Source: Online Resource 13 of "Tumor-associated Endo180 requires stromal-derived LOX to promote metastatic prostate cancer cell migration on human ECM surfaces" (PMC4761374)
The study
The authors film human metastatic prostate cancer cell lines on plastic, type I collagen and decellularized extracellular matrix (ECM) laid down by human fibroblasts or bone osteoblasts. They test what the collagen receptor Endo180 and collagen crosslinking by lysyl oxidase do in cell migration.

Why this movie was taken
It is a control for the Endo180 silencing experiment. The cells are PC3 cells carrying a non-targeting scrambled shRNA vector (shSCN), seeded at low density on ECM made by human HCA2 dermal fibroblasts, which were removed beforehand. The view is a single greyscale panel that looks like transmitted light; no fluorescent marker is shown, although the vector also carries coral GFP. One frame every 30 min for about 24 h (48 frames), starting after the cells were allowed to adhere; played at 6 frames/s. No clock or scale bar is visible; the strip at the bottom is blank.

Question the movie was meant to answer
What shapes do control cells take on this matrix, do they move singly or in groups, and how do they move over the day?

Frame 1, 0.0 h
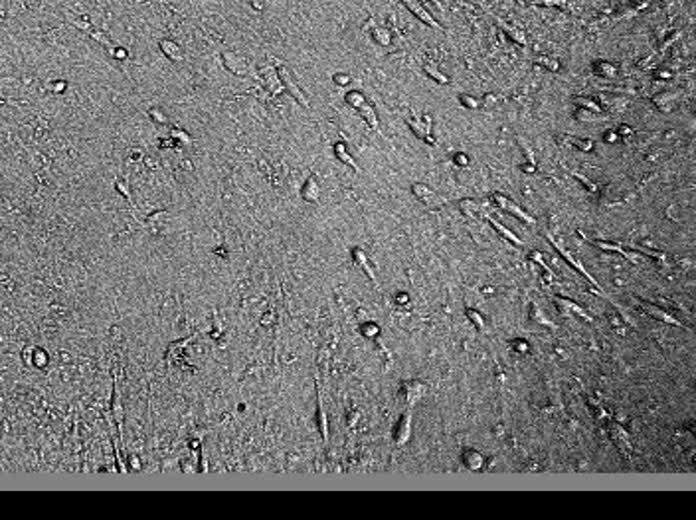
PC3 cells, a prostate cancer line derived from a bone metastasis, are sitting on a matrix that human dermal fibroblasts built before being removed. Such matrices are typically fibrillar, rich in collagen and fibronectin, and often aligned because fibroblasts line up as they deposit them. Cells grip the fibres through integrins and pull with actomyosin. Endo180, a recycling receptor, binds and internalizes collagen and has been linked to adhesion turnover and contractility, while lysyl oxidase crosslinks and stiffens the fibres. These control cells carry scrambled shRNA, so they should keep their Endo180 and give the baseline for silencing.

The cells have already attached and many have polarized: most are single, and many are spindle- or teardrop-shaped, some with a thin trailing or leading process. Neighbours share a long axis, oblique in the close-up and steeper in the sparser region near the lower edge, which suggests local contact guidance by fibres too faint to resolve reliably. A few cells lie side by side or end to end without forming a cohesive sheet. Others are round and refractile; they could be incompletely spread, dividing, dying or moving in a rounded mode. One frame cannot separate these, nor show which cells migrate or in which direction.

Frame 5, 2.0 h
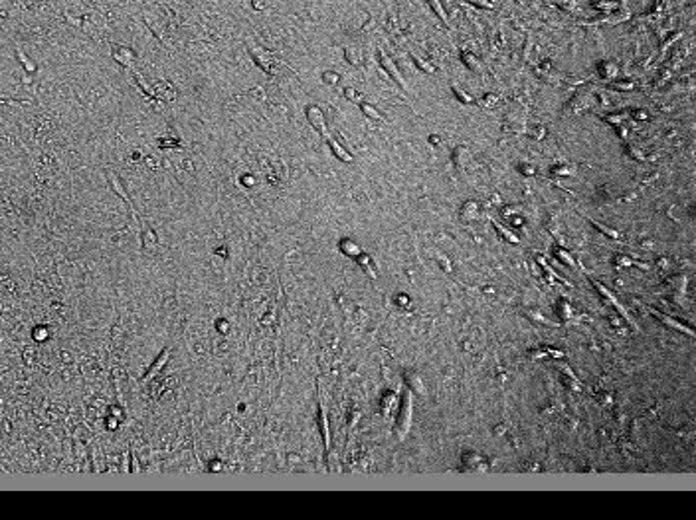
The PC3 cells are migrating as individuals along the shared axis, which strengthens the case for contact guidance. In the close-up, two parallel spindles shift together along their length, shortening at about 1 h and then elongating again. A very thin neighbour withdraws its rear while its body advances the same way. This is probably a cycle in which the front grips matrix and actomyosin contraction then frees the rear; adhesion turnover, and any Endo180 contribution, cannot be seen here.

Compact shape does not mean immobility: toward the centre, a cell contracts from a teardrop to a rounder form, travels more than its own length and stops against a slower cell. Another pair also closes up end to end. These contacts look like cells sharing a track rather than a cohesive group. Some cells, such as the spindle low in the middle, barely move. Near the lower edge, another spindle rounds by 1 h and then looks two-lobed, possibly dividing.

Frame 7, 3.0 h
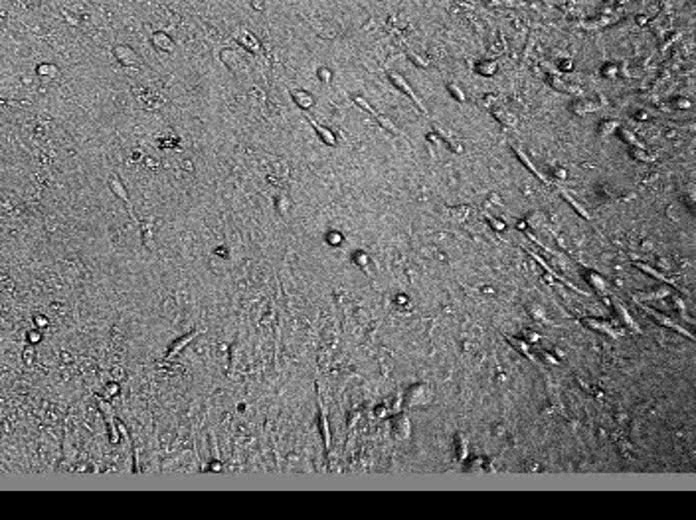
The matrix seems to set the axis of migration but not its direction. In the close-up, one cell lengthens down the axis along a thin process while a second spindle moves up it, by about half its own length every 30 min, until the two meet tip to tip; a compact cell between them barely shifts. Opposed travel on one line fits fibre guidance better than a shared chemical gradient or drift. The upper of these cells goes from compact to long and thin within 30 min, so shape switches quickly, probably as protrusion and contractility trade off.

Contacts are short-lived. The two cells that had met near the centre part, the one that had arrived rounding up and backing off. This could be contact repulsion, weak adhesion or rounding before mitosis.

Round cells are also a mixed group. At the far left, one splits into two equal round cells by 2.5 h, almost certainly a division. The two-lobed cell near the lower edge gives way to spindles, consistent with daughters respreading, though their lineage is unclear. Another round cell shifts and then flattens, as if regaining grip.

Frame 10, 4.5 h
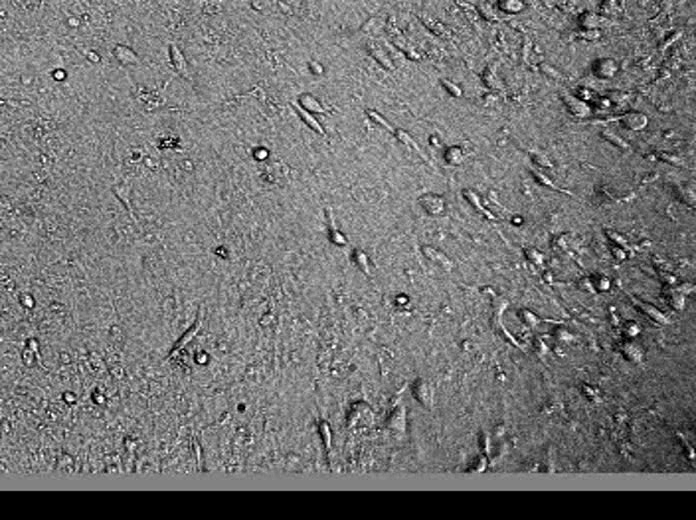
The PC3 cells keep switching between gripping the matrix and letting go, and the shape changes are often completed within one 30 min step. In the close-up, the tip-to-tip spindles part: the upper one contracts to a compact body by 3.5 h, stays nearly in place and later re-extends a thin process, while the lower one moves away along the axis. Long, thin cells beside them also shorten abruptly. Probably actomyosin contraction outruns adhesion until new protrusions grip. A strongly curved cell nearby suggests the tracks are not all straight.

The cell that rounded up near the centre re-elongates as one cell, arguing against rounding for mitosis and favouring temporary loss of grip or contact repulsion. Farther toward the upper left, a flattened cell rounds up and travels over a body length, so rounding need not stop movement.

Contacts are not all brief, as I implied earlier: one pair in the upper middle stays together while changing from end-to-end to side-by-side.

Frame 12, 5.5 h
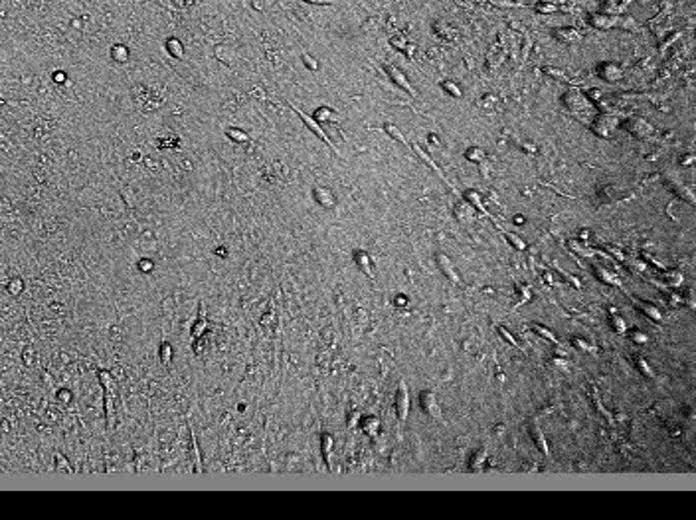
The PC3 cells are lining up in single file along the shared axis. The end-to-end pair above the close-up advances while its front cell stretches a long thin process, which by 5.5 h reaches a nearly stationary teardrop cell. A compact cell approaches from the other side, so four cells now lie along one line. Because they converge from opposite directions, this looks like shared guidance rather than a led group; whether the tips adhere is not visible.

The curved cell straightens into a short spindle on the same axis, so its bend may have been a passing shape rather than a curved track, as I suggested earlier.

The centre pair separates, with one cell backing away and becoming compact while its partner stays. The upper-middle pair remains together, one cell rounding as the other lengthens. Just below them, a round cell moves away and becomes a spindle, probably regaining grip, so roundness is reversible here too.

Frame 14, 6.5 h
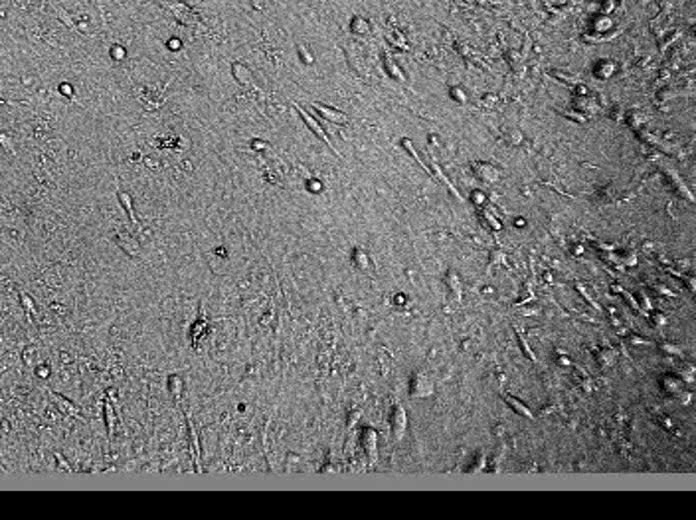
The PC3 file has shortened by crowding rather than by moving as a unit. The compact cell closes up on the teardrop from the far side, and the teardrop rounds by 6.0 h and stays round. The last cell of the original pair draws alongside its long partner, so end-to-end contact becomes partly side-by-side. Strong adhesion is not needed to explain this: cells sharing a track may simply be blocked by the cell ahead.

Nearer the upper left, a short spindle thins and lengthens, then gathers into a compact body farther along its axis, supporting the front-grip, rear-release cycle. In the close-up, the lowest spindle shortens as it moves, then re-elongates on a more oblique axis, so cells can reorient between local guidance cues.

The upper-middle pair persists, its rounded member now spread into a parallel spindle. By contrast, a flattened cell below it has become round and refractile by 6.5 h; contraction and mitotic rounding both remain possible.

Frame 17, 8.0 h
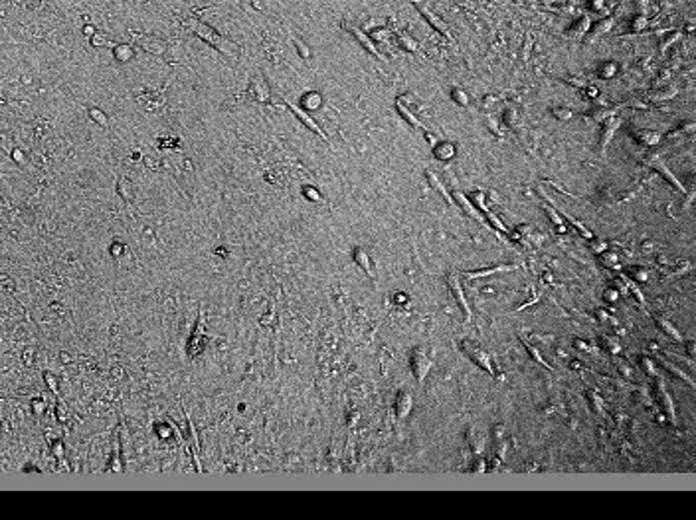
The PC3 cells follow the shared axis without being locked to it. Just below the earlier file, one cell is a steep spindle at 7.0 h, short and crooked at 7.5 h, then a long spindle lying across the common axis by 8.0 h, its end near a neighbour. It probably gripped differently oriented fibres or was redirected by contact.

Rounding again accompanies movement: a flat cell beside the file rounds up and travels over a body length, towards a spindle advancing the opposite way. In the file, the round teardrop cell appears to lengthen again beside its long partner, so crowding did not hold it round. A second, loose file forms in the denser region.

The upper-middle pair stays together, but one member has been large and round since 7.0 h; mitotic rounding is plausible, though no split is seen. The refractile cell below them meets an approaching cell, then only one distinct oval body remains, so overlap obscures its fate. At the far left, a round cell becomes two by 7.0 h, probably dividing.

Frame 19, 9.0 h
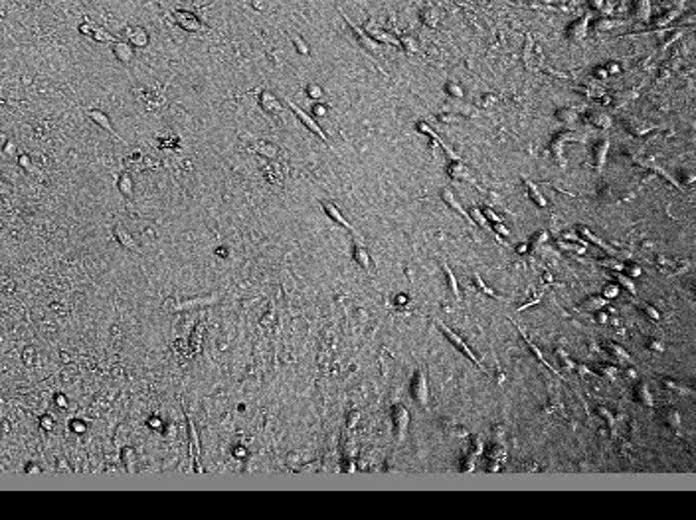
Two kinds of rounding in the PC3 cells now separate. The large round cell beside the upper-middle spindle has become two smaller round cells by 8.5 h, which then draw apart without respreading; this is almost certainly a division, so it had probably rounded for mitosis. A round cell in the dense upper-right region also becomes two touching round cells by 8.5 h. By contrast, the round cell at the tip of another spindle, just above the file, flattens without splitting and shifts along the axis, probably regaining grip.

The cell that had turned across the shared axis collapses to a compact body by 8.5 h and is a short spindle back on that axis at 9.0 h. The cross-axis grip was therefore temporary, perhaps because protrusions that find better-supported fibres outlast the others. Farther toward the centre, the oval cell left after the earlier overlap advances along the axis and stretches a thin process to a slower teardrop cell. A broad, very thin cell lies beside their meeting place at 8.5 h, so the partner that seemed to vanish probably spread flat instead of dying. Nearer the lower edge, two spindles lengthen, while file members shorten, so the cells cycle out of step.

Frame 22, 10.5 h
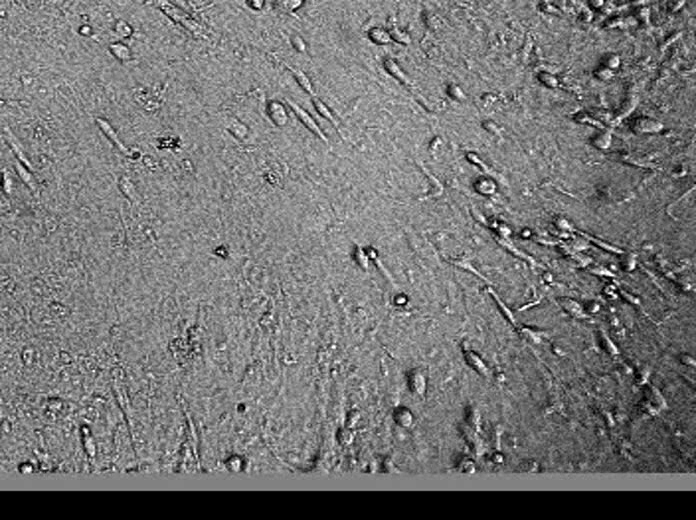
The PC3 cells that just divided now rejoin the migrating population. The sisters above the upper-middle spindle respread one after the other, the lower first by 9.5 h, and by 10.5 h both are spindles along the shared axis, nearly tip to tip. Daughters thus regain polarity within about 2 h of division, probably because new adhesions follow the same fibres. Two round cells at the far left also become aligned spindles.

Toward the centre, the cell that had reached out to the slower teardrop closes in, rounds against it by 10.0 h, then sends a thin process beyond it. Blocking, which I suggested for the file, is therefore not inevitable.

In the close-up, one cell stretches down the axis as a spindle advances up it until their ends meet, so another line forms by convergence. Nearby, a long spindle collapses within 30 min, then re-extends farther along. Above the file, a pair advances together and its front cell becomes large and round; mitosis is possible, but no split is visible.

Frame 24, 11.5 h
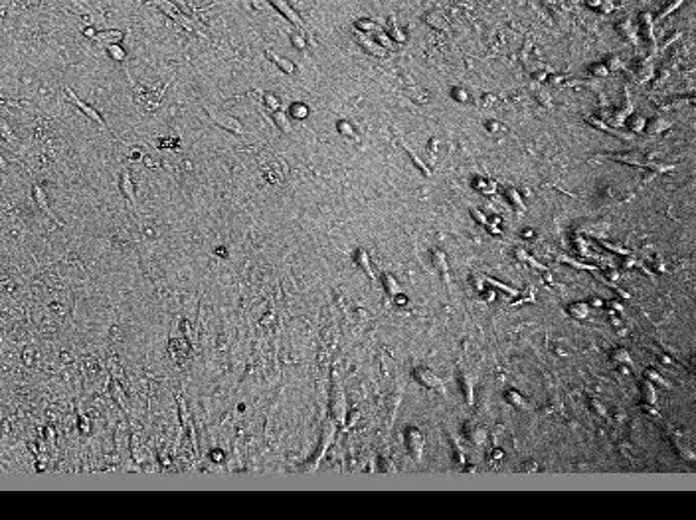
The PC3 cells show front-grip, rear-release movement clearly near the centre. The cell that had sent a process past the slower teardrop lengthens into a spindle at 11.0 h, then gathers into a compact body near the far end of that process by 11.5 h. The teardrop barely shifts, so the passing cell was neither blocked nor led by it. Probably the process gripped matrix ahead, then contraction pulled the body forward.

In the upper middle, the recent sisters leave in opposite directions along their shared axis, both shortening as they part. Division therefore does not hold daughters together as a group. Their long spindle neighbour also shortens, and a large round cell occupies its place by 11.5 h, possibly entering mitosis. The oval beside it gives way to two smaller bodies, but overlap could explain this.

In the close-up, the converging line breaks up: its upper cell backs off while the others crowd side by side, another short-lived contact. The large round cell above the file looks lobed at 11.5 h, but division is unconfirmed.

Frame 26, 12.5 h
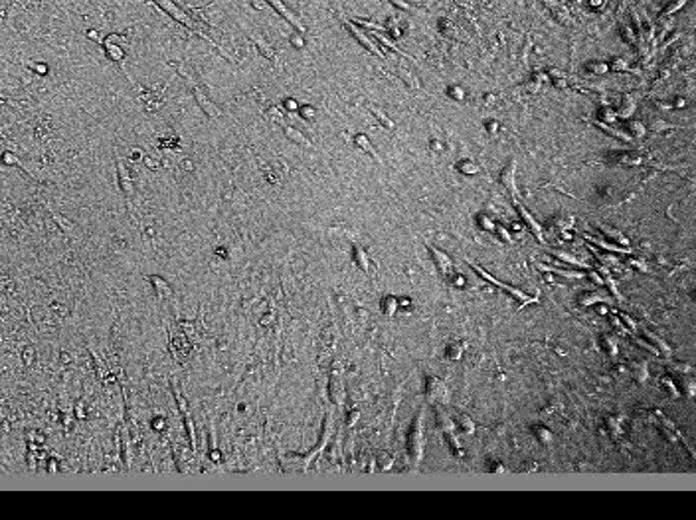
The PC3 cells in the dense region shift toward elongation, probably because new adhesions and protrusions briefly outweigh contractility. In the close-up, crowded compact cells give way by 12.0 h to parallel spindles that overlap or lie end to end, and a compact cluster at the upper edge also lengthens, leaving one cell round. The lobed cell above the file gives way by 12.0 h to two flatter bodies next to its spindle neighbour, so three cells stand where there were two; it probably divided. Another close-up spindle reaches a short bent strand that had stood bare and unmoving for hours, and the two together look like a cell with a forked end. The strand is probably matrix, or residue from an earlier cell. It shifts slightly as the cell arrives, so the cell may be tugging it.

The large round cell in the upper middle becomes two touching round cells by 12.0 h, which separate slightly by 12.5 h. This is almost certainly division, supporting the earlier suspicion of mitotic rounding.

Contraction without division continues elsewhere: toward the upper left, a spindle shortens to an oval and then to a nearly round body while travelling more than its length along its axis. In the upper middle, two other cells move in opposite directions, again arguing against drift or a shared direction.

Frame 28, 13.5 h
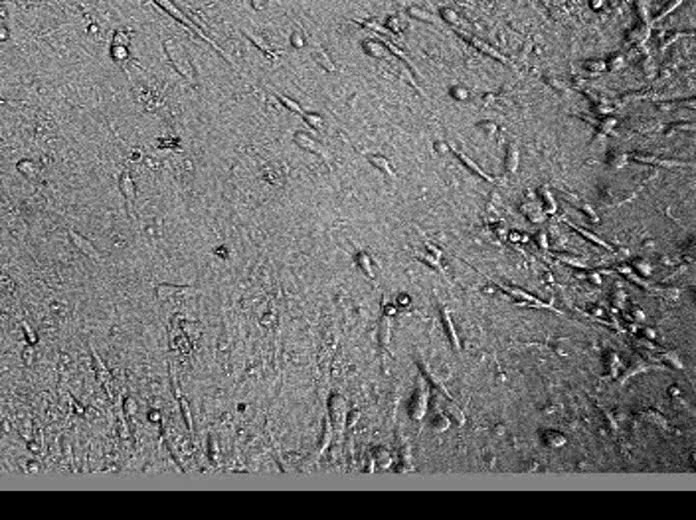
The recent PC3 daughters regain polarity: the upper-middle sisters, still round at 13.0 h, respread by 13.5 h, one a spindle and the other a teardrop, nearly end to end on the shared axis. That is within about 1.5 h of separating, so realignment after division recurs quickly, probably because new adhesions follow the same matrix.

In the close-up, the spindle lying over the bent strand gathers its body along it, trailing a long, thin process, while the strand's free end still shows beside the cell. The cell probably uses the strand, or matrix beneath it, as a hold. A compact cell to its lower left becomes a straight, steep spindle while moving up its axis. By contrast, many spindles in the dense region shorten into compact bodies, so their elongation was transient. One thin, curved cell lies across the common axis; it is probably a daughter of the lobed cell.

Near the centre, a spindle emerges beside two refractile round bodies. One of these has sat in the same place since the first frame without spreading or dividing, so it is probably dead or only loosely attached. The other is probably the cell that passed the teardrop and rounded up against it, and the spindle may be its re-extended end.

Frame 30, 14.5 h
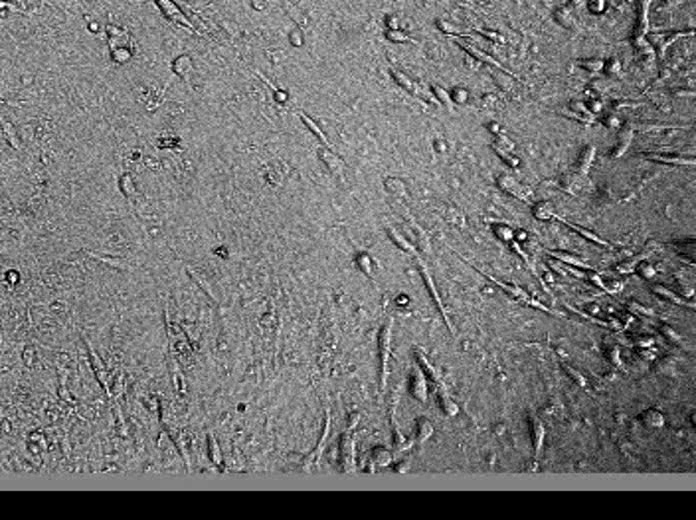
The PC3 cells cycle back toward elongation in the dense region, where several parallel spindles replace compact bodies by 14.5 h, so contractility and adhesion keep trading dominance. In the close-up, the end of the bent strand sticks out from under the overlying spindle at 14.0 h and is hidden at 14.5 h, when the cell has a tapered body and a long process. Because the strand was there long before this cell, the changing fork reports how the cell covers or pulls it and not a protrusion gained and lost.

Above it, a steep spindle emerges from the crowded upper-right group by 14.0 h and shortens as it moves off across the common axis. Local guidance probably differs there, although neighbours could also redirect it.

In the upper middle, the spindle-teardrop pair parts: the upper cell rounds with a thin process still attached, and the lower lengthens away along the axis. Near the centre, the newer of the two refractile bodies disappears beside a spindle that shifts downward, so it was probably that cell's rounded end; the long-stationary one remains.

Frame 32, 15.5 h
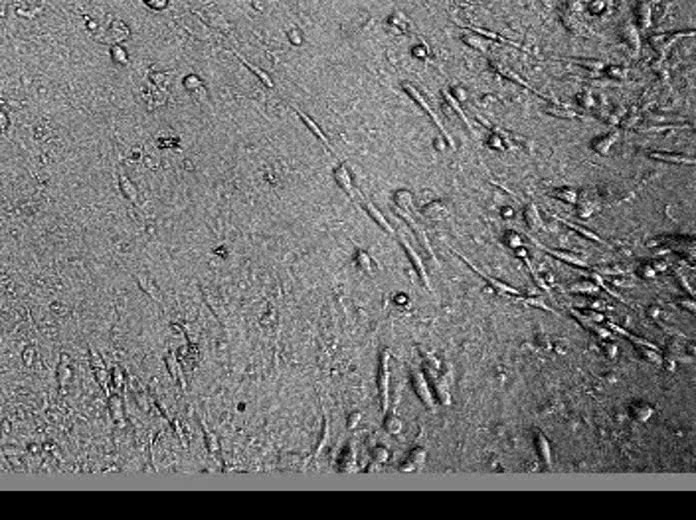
The PC3 cells assemble another single file, this time mostly of elongated cells, and again by convergence. By 15.5 h five lie nearly tip to tip along the shared axis between the upper middle and the centre: the two lower spindles advance up it, while a flat cell above them becomes a teardrop and shifts down toward them. The rounded cell at the top re-extends into a spindle directed along its earlier thin process and slides up the axis, probably by regaining grip there. Opposed movements along one line again favour shared matrix guidance over a leader, though tip adhesion cannot be judged.

In the close-up, the two steep cells lying across the common axis collapse to compact bodies by 15.0 h, and one re-tapers by 15.5 h, so off-axis elongation is again short-lived. Below, compact bodies give way to a long spindle on the common axis. Toward the upper left, by contrast, a cell loses its process and rounds up, so the cells remain out of step.

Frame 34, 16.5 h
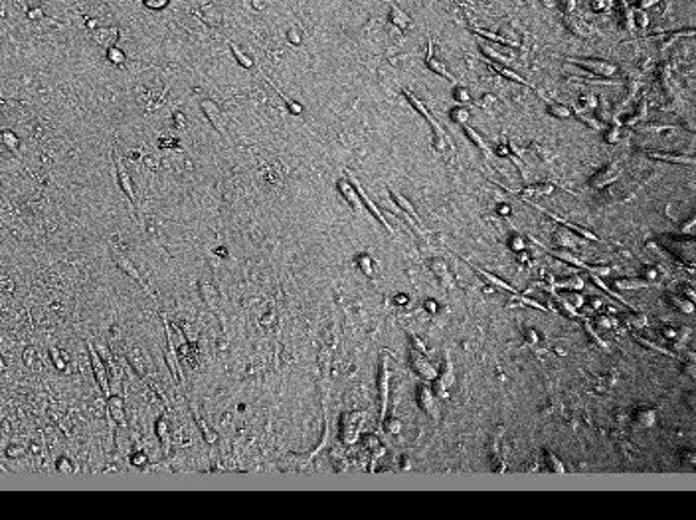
The PC3 file breaks apart within an hour, so it was another convergence on shared guidance and not a cohesive strand. Its upper two cells shorten by 16.0 h and move up the axis; by 16.5 h the second is a small round body behind a long, thin process pointing the way it has moved. That fits a gripping front with a contracted rear. The teardrop barely shifts, while the spindle next to it extends alongside, turning tip-to-tip contact into side-by-side overlap. The lowest spindle is lost from the line by 16.0 h, with a flattened cell nearby that may be the same cell.

The cell that had rounded toward the upper left flattens by 16.0 h, then slides down the axis as a broad spindle, probably regaining grip. In the upper middle, a refractile round cell also tapers into a spindle, and two spindles shorten and re-extend. Two round cells now sit just beside them. The upper one has stayed near that spot for hours without dividing, so it is probably not in mitosis; the lower one is newly round, of unclear origin, and could be entering mitosis.

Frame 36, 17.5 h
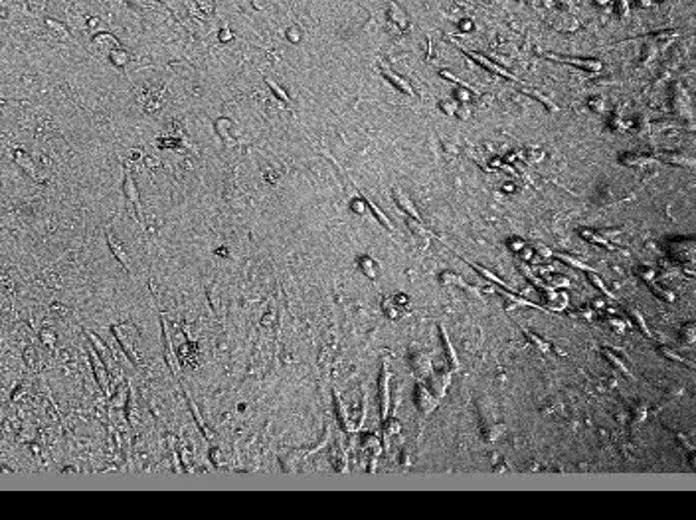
One PC3 cell divides. In the upper middle, the lower of the two round cells is replaced by two smaller touching bodies by 17.0 h, while the upper round cell stays whole. This supports mitotic rounding for that cell only.

Farther up the old file's axis, the small round body follows its thin process upward by 17.0 h, then becomes a short spindle as the process disappears, as expected if the front gripped and the rear was pulled in. The cell ahead rounds up yet keeps moving away along the same axis.

Lower in that line, the teardrop shrinks to a round body by 17.5 h while its parallel neighbour sends a long process up the axis, so even touching cells stay out of phase. In the close-up, one spindle collapses as another lengthens into end-to-end alignment. Above them, spindles give way to a ragged cluster; contraction, blebbing or early death remain possible.

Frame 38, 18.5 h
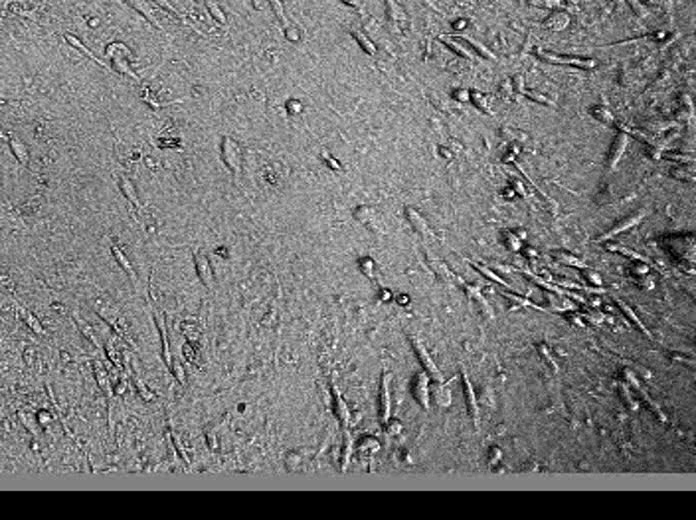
The PC3 cells keep reversing along shared axes. On the old file's axis, the spindle with the long upward process gathers into a compact body by 18.0 h and is probably the small body near the process's far end at 18.5 h, again fitting front grip and rear release. A thin, flat cell now lies where its round neighbour had been, so that neighbour probably respread, though identity is not certain. The short spindle ahead of it shifts back down the same axis while rounding up, so direction is not fixed even in one cell.

In the close-up, part of the ragged cluster I thought might be dying re-extends into a long, straight process by 18.5 h, which favours reversible contraction for at least one cell. Compact cells in the dense region give way to parallel spindles. Above them, an oval cell probably stretches into a spindle across the common axis within 30 min; a faint beaded line of similar slant nearby, in place since the first frame, hints at differently oriented matrix.

Near the centre, a teardrop extends a process toward two round refractile cells: the long-stationary one and a newer neighbour whose origin is unclear.

